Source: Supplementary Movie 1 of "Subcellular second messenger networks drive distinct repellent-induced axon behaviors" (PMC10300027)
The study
The authors grow axons of retinal ganglion cells from explants of embryonic day 14.5 mouse retina in culture, and study how cAMP, cGMP and calcium signals act when the axons meet two guidance molecules known as repellents, ephrin-A5 and Slit1.

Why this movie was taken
A fixed-cell assay gives only a coarse view of the response, so living axons were filmed while a molecule was added to the medium. Left: sham (PBS). Middle: ephrin-A5 (500 ng/mL). Right: Slit1 (200 ng/mL). Images are DIC (transmitted light, no fluorescent marker), 40x oil objective, 37 °C, one image every 15 s. The growth cone is the structure at the axon tip. The printed clock (min:s) runs from 00:15 to 35:00. The text describes 20 min of recording after addition; the exact time of addition is not stated. The panel labels are absent in the first frame and present in the last; they may mark the addition, but this is unsure. No scale bar is visible in the frames shown.

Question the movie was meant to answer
What do the axon and its growth cone do over time in each of the three conditions, and do the conditions differ?

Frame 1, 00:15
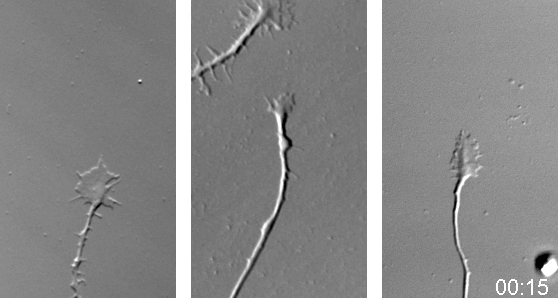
Each axon is a retinal ganglion cell's outgoing process, a microtubule-packed shaft ending in a motile growth cone that steers it. In growth cones generally, actin polymerises at the leading edge and flows rearward; when adhesions to the substrate grip that flow, the edge advances and microtubules follow to build new shaft. Repellents tip this balance toward actin loss, contraction and de-adhesion. Ephrin-A5 acts through EphA receptors and Slit1 through Robo receptors, and the study asks how cAMP, cGMP and calcium relay these signals. The movie tests the outcome: whether axons stall, collapse or retract.

All three axons still carry spread growth cones, and with no treatment labels yet, this is probably the baseline. The sham growth cone is a broad, thin lamella ringed by short filopodia, with more filopodia along its shaft. The axon destined for ephrin-A5 has a smaller, frilled growth cone on a thick, smooth shaft, with a swelling (perhaps packed organelles or a former growth cone site) and a few fine lateral filopodia; a neighbouring axon bristles with them. The Slit1 growth cone is elongated with a serrated margin. These starting differences mean each axon is best judged against itself. One frame cannot show whether any is advancing.

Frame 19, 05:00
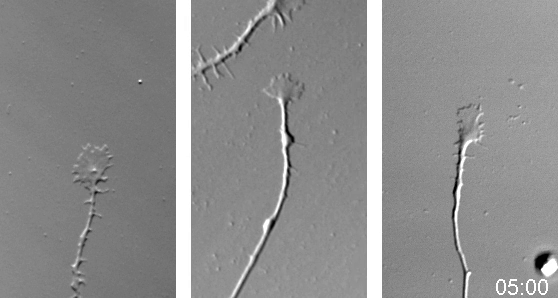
All three axons are elongating, so their growth machinery works before any visible repellent response; with labels still absent, this is probably the pre-addition baseline. Each growth cone moves forward while remaking its edge within a minute: the sham cone alternates between a smooth lamella and a spiky, filopodial form, as branched and bundled actin networks probably trade dominance. Such brief narrowing is therefore not collapse.

The Slit1 axon adds the most shaft. Its growth cone's rear narrows into new axon that still bears short filopodia where the spread cone had been. This is consolidation, in which microtubules and organelles presumably fill the cone's centre as the actin-rich margins withdraw. The ephrin-A5 axon advances more modestly, and its small cone opens into a fan. The swellings along its shaft barely shift, so it lengthens mainly near its tip rather than by the whole shaft sliding forward. The neighbouring axon's spread front passes largely out of the field; it is probably advancing too, but that cannot be seen here.

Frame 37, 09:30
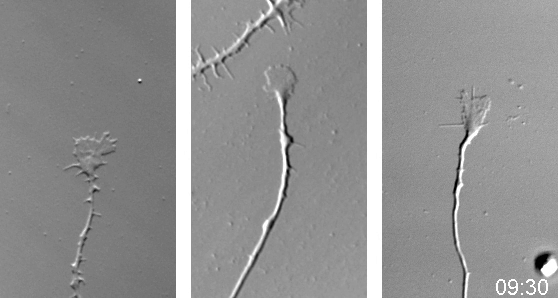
The three axons are still growing, and none shows collapse or retraction, which fits a continuing baseline (treatment labels remain absent). The Slit1 axon still leads, gaining about one and a half times as much as the sham axon, while the ephrin-A5 axon gains about half as much as sham. These paces differ before any visible response, so each axon's later behaviour has to be compared with its own earlier rate.

Each cone repeatedly swaps a spread edge for a spiky one. The ephrin-A5 cone passes from fan to spikes and back, then splays for a couple of minutes before ending as a smooth, rounded lamella. Actin bundles are probably forming and being reabsorbed into a branched network, letting the cone probe the substrate without losing its hold. Its neck also bends slightly to one side as the cone shifts, a small steering change made without visible contact with the neighbouring axon.

Behind the Slit1 cone, the new shaft has lost most of its short filopodia, so consolidation there is maturing, while the cone itself extends a long lateral filopodium. The sham axon keeps its shaft protrusions, so suppression of lateral actin differs between these axons even before any visible response.

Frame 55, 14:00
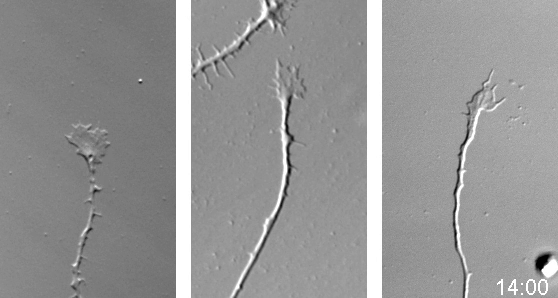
All three axons keep remodelling their growth cones, but both the Slit1 and ephrin-A5 tips stop advancing during this interval. With labels still absent, nothing yet points to a repellent response. The Slit1 axon gains most, about twice the sham gain, all of it by about 12:15: its cone slims to a narrow, pronged form while the shaft pushes into its base. The tip then holds in place, and the cone partly reopens with side spikes. Microtubules and organelles are probably filling the cone faster than its actin margin spreads, so this looks like rapid consolidation followed by a pause rather than collapse. It also shows that a slim cone with a halted tip can arise before any visible treatment.

The sham cone narrows and re-fans twice with a modest net gain. Spikes on its older shaft hold their places, so new length is being added near the tip.

The ephrin-A5 axon edges forward until about 12:15, then stalls. Its rounded lamella gives way to a lasting spiky edge, its neck shifts sideways and straightens, and the base of the cone slips back slightly. Filopodial bundles probably now outweigh branched actin, with too little net traction to extend. Because growth cones commonly pause, and the Slit1 tip has stopped too, this may be an ordinary pause.

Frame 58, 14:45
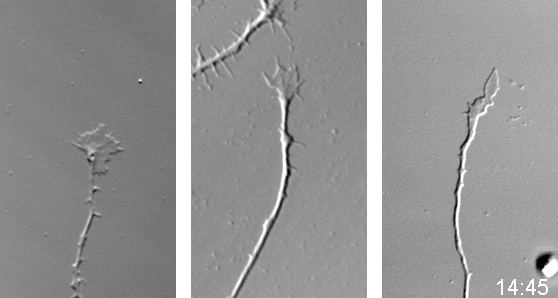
All three growth cones spend this interval rearranging their actin margins rather than advancing, and none collapses or retracts. Over 45 seconds, that is probably ordinary exploration.

The Slit1 cone narrows again. Its side filopodium swings forward until its tip meets the leading one, turning a two-pronged front into a closed spearhead. Rearward actin flow and motor pulling probably swing filopodia in this way, and membrane veil may now span the gap, though it is too thin to be sure. Its tip holds its place, so this is reshaping without loss of ground.

The sham cone shifts its lamella to one side: one flank thins to bare filopodia while the other spreads and sends a lobe back beside the neck. Actin assembly is probably being redistributed around the margin.

The ephrin-A5 cone splays longer filopodia but gains almost nothing, and its shaft is unchanged, so its pause continues. The neighbouring axon lengthens a filopodium toward it without visible contact.

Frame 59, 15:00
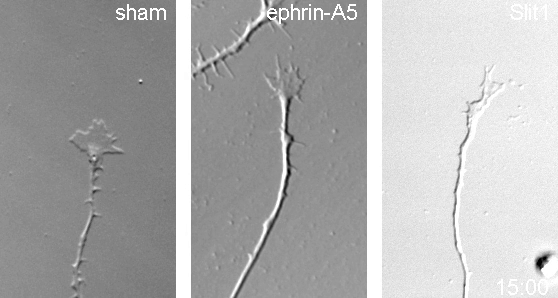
The axons have probably just met their treatments: the labels appear now, leaving exactly the 20 minutes of recording described. No growth cone collapses or retracts. Fifteen seconds gives the ligands little time to mix in, engage EphA or Robo receptors and remodel actin, so this frame is best read as the reference state for each axon.

The Slit1 cone reopens its spearhead into a forward prong and a side prong splayed outward, so its two filopodia had probably met only briefly rather than fused. Its shaft keeps its course; its thicker, paler look comes with brightening of the whole field, not swelling. The sham cone withdraws the lobe beside its neck, leaving short spikes there, and spreads its lamella forward. Because sham remodels this quickly too, the Slit1 change cannot be called a response. The ephrin-A5 cone stays spiky and nearly stationary, so its pause began before the labels and should not be credited to ephrin-A5.

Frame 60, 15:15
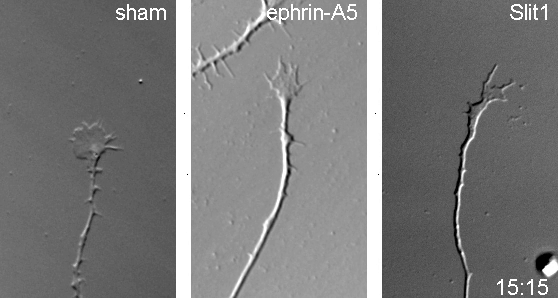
All three axons hold their ground and show no collapse or retraction in the first 15 seconds after the labels appear. The sham and Slit1 fields have dropped together to a lasting darker level than before the labels, which supports handling of the dish, and so addition, at about this moment. Ligand may therefore still be mixing in, and any receptor signal has yet to reach the cytoskeleton visibly.

The Slit1 axon keeps its course and calibre now that the brief brightening is over, which supports reading its apparent thickening as optical. What looked like a side prong now reads as a small lamella carrying several short filopodia beside the long forward one, so the cone still holds two competing exploratory fronts.

The sham cone changes at least as much: its lamella rounds up, drops a lobe back beside the neck and gathers spikes on the opposite flank, probably as actin assembly shifts around the margin again. The ephrin-A5 cone loses a little spread on one side but keeps its long filopodia and tip position, well within its earlier fluctuations.

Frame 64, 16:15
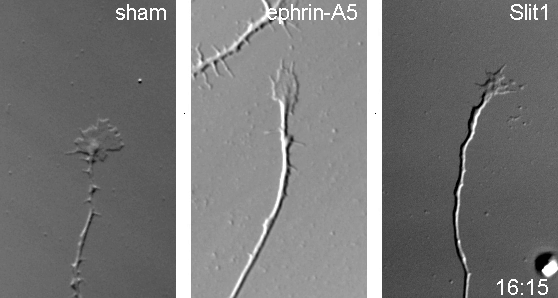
All three growth cones are still remodelling without retracting a minute after the labels appeared, but both treated cones become more compact, a change worth watching. In the Slit1 axon, the broad base of the cone narrows into thick shaft while the long forward filopodium shortens. The remaining cone then puts out short spikes on both sides with its tip roughly in place. Microtubules and organelles are probably filling the base as its actin margin withdraws, the same consolidation seen before the labels, though early Slit1-driven margin loss could look similar.

The ephrin-A5 cone draws in its splayed side filopodia over the minute and becomes a narrower, longer oval, one flank reaching back beside the neck. Its tip gains nothing and may slip slightly. Less lateral actin protrusion would fit EphA signalling, but this cone has changed shape like this before.

The sham cone withdraws its rear lobe and spreads toward the opposite flank, again with little net advance, so a stationary tip alone does not yet indicate repulsion.

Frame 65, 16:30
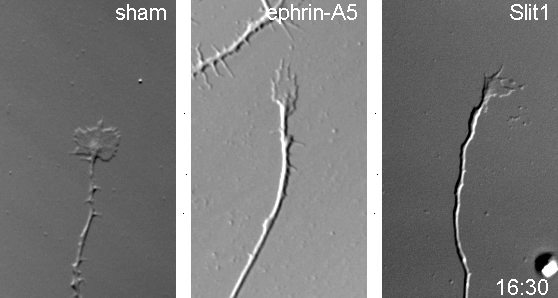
All three axons hold their length over these 15 seconds while their growth cones keep redistributing actin, so no repellent response can be called yet. The Slit1 axon changes most at its tip: the short spikes on one flank are lost or drawn in, and the thick shaft profile now runs up that side into the cone, leaving a small lamella on the other flank. Microtubules and organelles are probably pushing in along one edge as its actin margin withdraws, continuing the consolidation seen earlier; early Robo-driven margin loss remains possible. Bends along the shaft behind it stay fixed and the tip keeps its place, so the axon is neither being pulled back nor visibly slackening.

The ephrin-A5 cone stays narrow, its edge slightly more notched between filopodia, probably from local veil withdrawal, but its tip does not slip further. The sham cone evens out into a rounder lamella without advancing, so one-sided margin loss and regrowth is still within untreated behaviour.

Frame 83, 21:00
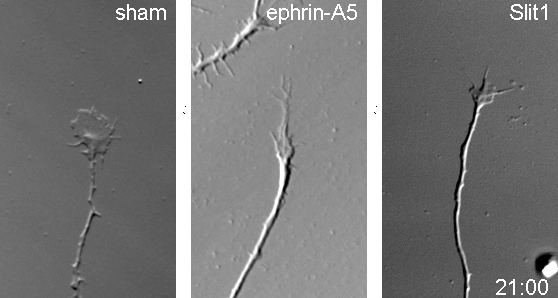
The ephrin-A5 axon now collapses and retracts, the first clear divergence from sham. About two minutes after the labels its growth cone starts to shrink from the front, and by about 18:30 it has lost its veil and kept only a few prongs. From about 18:00 the thick shaft withdraws, some five times faster than the slight backward creep of the cone's base before, to the site of its old lateral filopodia and beyond. Thin strands stay stretched ahead with their tips then nearly in place, first parallel, then drawn together; these are probably retraction fibres held by residual adhesions. A small bulge leaves the older shaft swelling and runs rearward while short lateral spurs keep their places, so the axon's contents are probably drawn back inside a still-anchored membrane. EphA signalling probably drives actin loss and actomyosin contraction, with microtubules withdrawing too. The blunt new end briefly puts out a small lamella and spikes, so actin assembly is not abolished.

The Slit1 cone loses about half of its spread area and alternates between compact and spiky forms, with one forward filopodium reaching out at about 19:00 and then shortening. Its tip otherwise stalls or slips back slightly, and the bends just behind it straighten in part, perhaps from rising tension; this looks like partial collapse, without comparable retraction. The sham cone keeps rebuilding a broad lamella and edges forward, so the ephrin-A5 change clearly exceeds ordinary remodelling.

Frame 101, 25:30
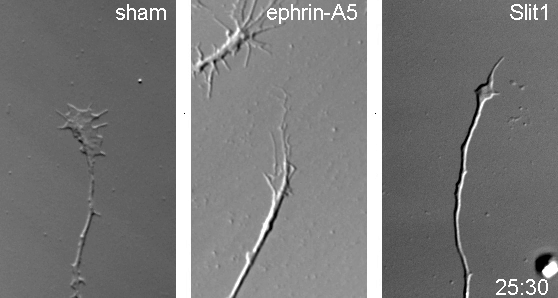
The ephrin-A5 axon keeps retracting, at about half the pace of its initial collapse. Its thick shaft withdraws farther while the strands ahead thin and separate; their tips slip back only slightly, supporting the retraction-fibre reading. Contraction and microtubule withdrawal are probably outpacing detachment of the old adhesions. Behind the retracting end the shaft thickens by about half, and two bulges run rearward in turn, the first passing a short lateral spur that stays fixed. Cytoplasm, organelles and perhaps packed microtubules are thus probably being pulled back through a membrane still anchored to the substrate. The retracting end fleetingly encloses a frayed, looped region, then sprouts short side prongs, so local protrusion persists without restoring a growth cone.

The neighbouring axon now ends visibly in a starburst of fine processes where thick shaft had continued out of view. It is probably retracting too, although some of its side filopodia lengthen, so actin is not uniformly suppressed.

The Slit1 cone loses side protrusions and becomes a small body with one long forward filopodium. Its shaft holds its length, consistent with partial collapse without retraction. The sham cone alternates between fan and spikes and bends sideways, yet keeps its spread area and advances at least as fast as it did before the labels.

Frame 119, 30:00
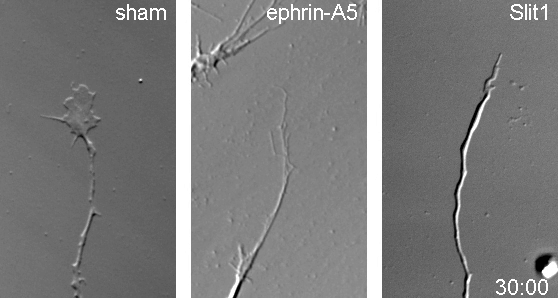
The ephrin-A5 axon's retraction speeds up, to about three times its pace in the preceding minutes, and its thick shaft nears the edge of the field on the explant side. The bulge behind the tip runs ahead of it and is out of view by about 27:30. The strands ahead lengthen as the shaft leaves, but their tips stay anchored, so contraction is probably still pulling material out of a membrane held by old adhesions. Until 29:30 the two strands stay parallel and join near the shaft end. By 29:45 most of the thinner one has swung onto the thicker, leaving only a short piece near its anchored tip. So abrupt a shift suggests that a stretch under tension let go of the substrate and snapped onto its neighbour, though breakage is possible. The withdrawing end repeatedly frays, then sprouts side prongs without rebuilding a cone. The neighbouring axon's thick shaft also draws back, leaving long straight fibres, which confirms its suspected retraction.

The Slit1 cone briefly puts out spikes, then loses its remaining body and becomes a thin, kinked process on a full-length shaft. Its tip holds, so collapse is now nearly complete without axon withdrawal; Robo signalling probably removes marginal actin while shaft adhesion or microtubules resist contraction. The sham cone still cycles through spiky and spread forms and keeps advancing.

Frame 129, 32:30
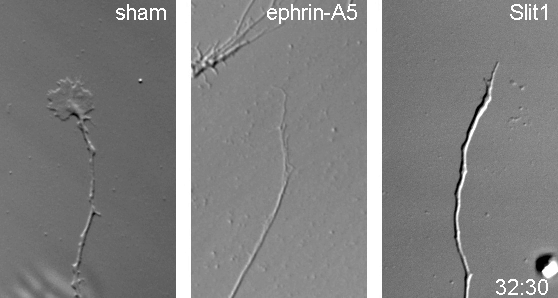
The ephrin-A5 axon completes its withdrawal from the filmed area. By 31:15 its thick shaft has left the field, leaving a long, thin strand that keeps the old path, bend and tip position. This retraction fibre is probably membrane with some residual actin, still stuck to the substrate while contraction and microtubule withdrawal pull the axon proper away. The short free strand disappears within the first 30 seconds, either zippered onto the main fibre or detached. The neighbouring axon remains reduced to spiky processes behind long fibres.

The Slit1 axon keeps its thick shaft, but its tip slips back slightly. A small side web and splayed prong appear, then largely fold away, so actin can still assemble without rebuilding a cone.

The sham axon makes new shaft: its cone's rear narrows into a longer, sideways-angled neck while the lamella rounds into a finely spiked fan ahead. That consolidation and turning confirm that untreated growth machinery still works this late.

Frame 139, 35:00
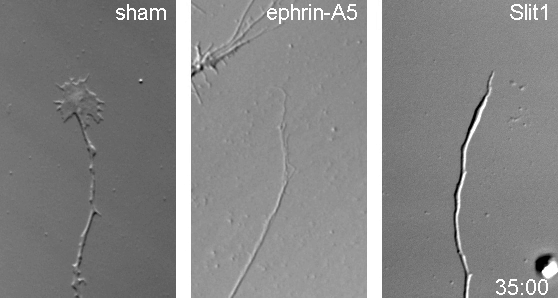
The three axons end the movie in different states. The Slit1 axon folds its side web into the shaft, briefly raises another prong at about 33:45, then loses it. Its tapered tip slips back slightly while the thick shaft stays, so the cone has collapsed with only minimal withdrawal.

The ephrin-A5 axon has left a retraction fibre whose tip still holds. The fibre's lower stretch becomes slightly kinked, probably as tension slackens. A fine strand beside its upper part also stays in place; it lies on the opposite flank from the strand that joined the main fibre, so it is probably a separate remnant with its own adhesion. The neighbouring axon's spiky end draws back farther and thins, supporting continued retraction.

The sham cone stretches backward along its neck, then re-forms a fan shifted toward the opposite flank, while the neck sheds its spikes. It gains no clear length here, but its actin margin still rebuilds within minutes.

The contrast suggests that EphA signalling strongly engages shaft withdrawal, whereas Robo signalling mainly disables the cone, though one main axon per condition cannot establish this.

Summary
A retinal axon grows when actin assembly and adhesion at its growth cone outpace contraction, letting microtubules follow and form new shaft. From 00:15 all three axons lengthened while their cones cycled between spread and spiky forms, the Slit1 axon fastest. The Slit1 and ephrin-A5 tips both stopped advancing at about 12:15. Labels appeared at 15:00, probably marking addition; through 16:30 no cone clearly departed from its earlier behaviour.

About two minutes after the labels, the ephrin-A5 cone began to shrink from the front; it lost its veil by about 18:30, and from about 18:00 the shaft withdrew. Retraction slowed, then sped up after 25:30, and the thick shaft was out of the field by 31:15, leaving thin strands. The Slit1 cone shrank more gradually: about half its spread area at 21:00, a small body with one long filopodium at 25:30, a thin tip by 30:00, and a tapered end at 35:00 on a nearly full-length shaft. The sham cone kept rebuilding its lamella and advanced at about its earlier pace. EphA and Robo signalling probably tip the balance toward actin loss, with strong contraction and microtubule withdrawal only in the ephrin-A5 axon.

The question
The conditions differ. The sham axon keeps a spread, remodelling cone and advances (16:15 to 35:00). The ephrin-A5 axon collapses and then retracts over a long distance (25:30, 31:15, 35:00), and its neighbour retracts too. The Slit1 axon loses its cone more slowly and does not resume advancing; its tip ends close to where it was at 15:00 (25:30, 35:00).

The movie answers clearly for these axons but only partly for the conditions in general. There is one main axon per panel, and the addition time is inferred. Both treated axons had paused before the labels, so the cone loss and retraction are the responses, not the halt itself. The doses differ, so relative potency cannot be judged. Recovery and the second messengers are not tested.

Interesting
1. The ephrin-A5 axon leaves a thin strand along its old path, bend included, at 35:00; earlier, bulges ran rearward while lateral spurs stayed fixed. The axon's contents may have been pulled out of an anchored membrane. Other retinal axons given ephrin-A5 also leave a long trailing process [PMC5059439]. I am confident of the strand, unsure of its content. Membrane, actin and tubulin labelling, then ligand washout, would test this and whether it guides regrowth.

2. The Slit1 axon loses its cone but keeps its shaft, so collapse and retraction may be separable. In retinal axons, buffering cAMP near lipid rafts slowed ephrin-A5 retraction without affecting collapse [PMC5059439]. I am fairly sure for this axon, but not that the ligand determines the difference. Dose series across many axons, with myosin II inhibition or microtubule stabilisation, would test this.

3. Protrusion persists during ephrin-A5 retraction: the shaft end sprouts prongs, and some of the neighbour's side filopodia lengthen around 25:30. Repulsion may suppress actin locally, although some fine processes could be retraction fibres. I am moderately sure. Live actin imaging with local cAMP, cGMP or calcium sensors would separate these.

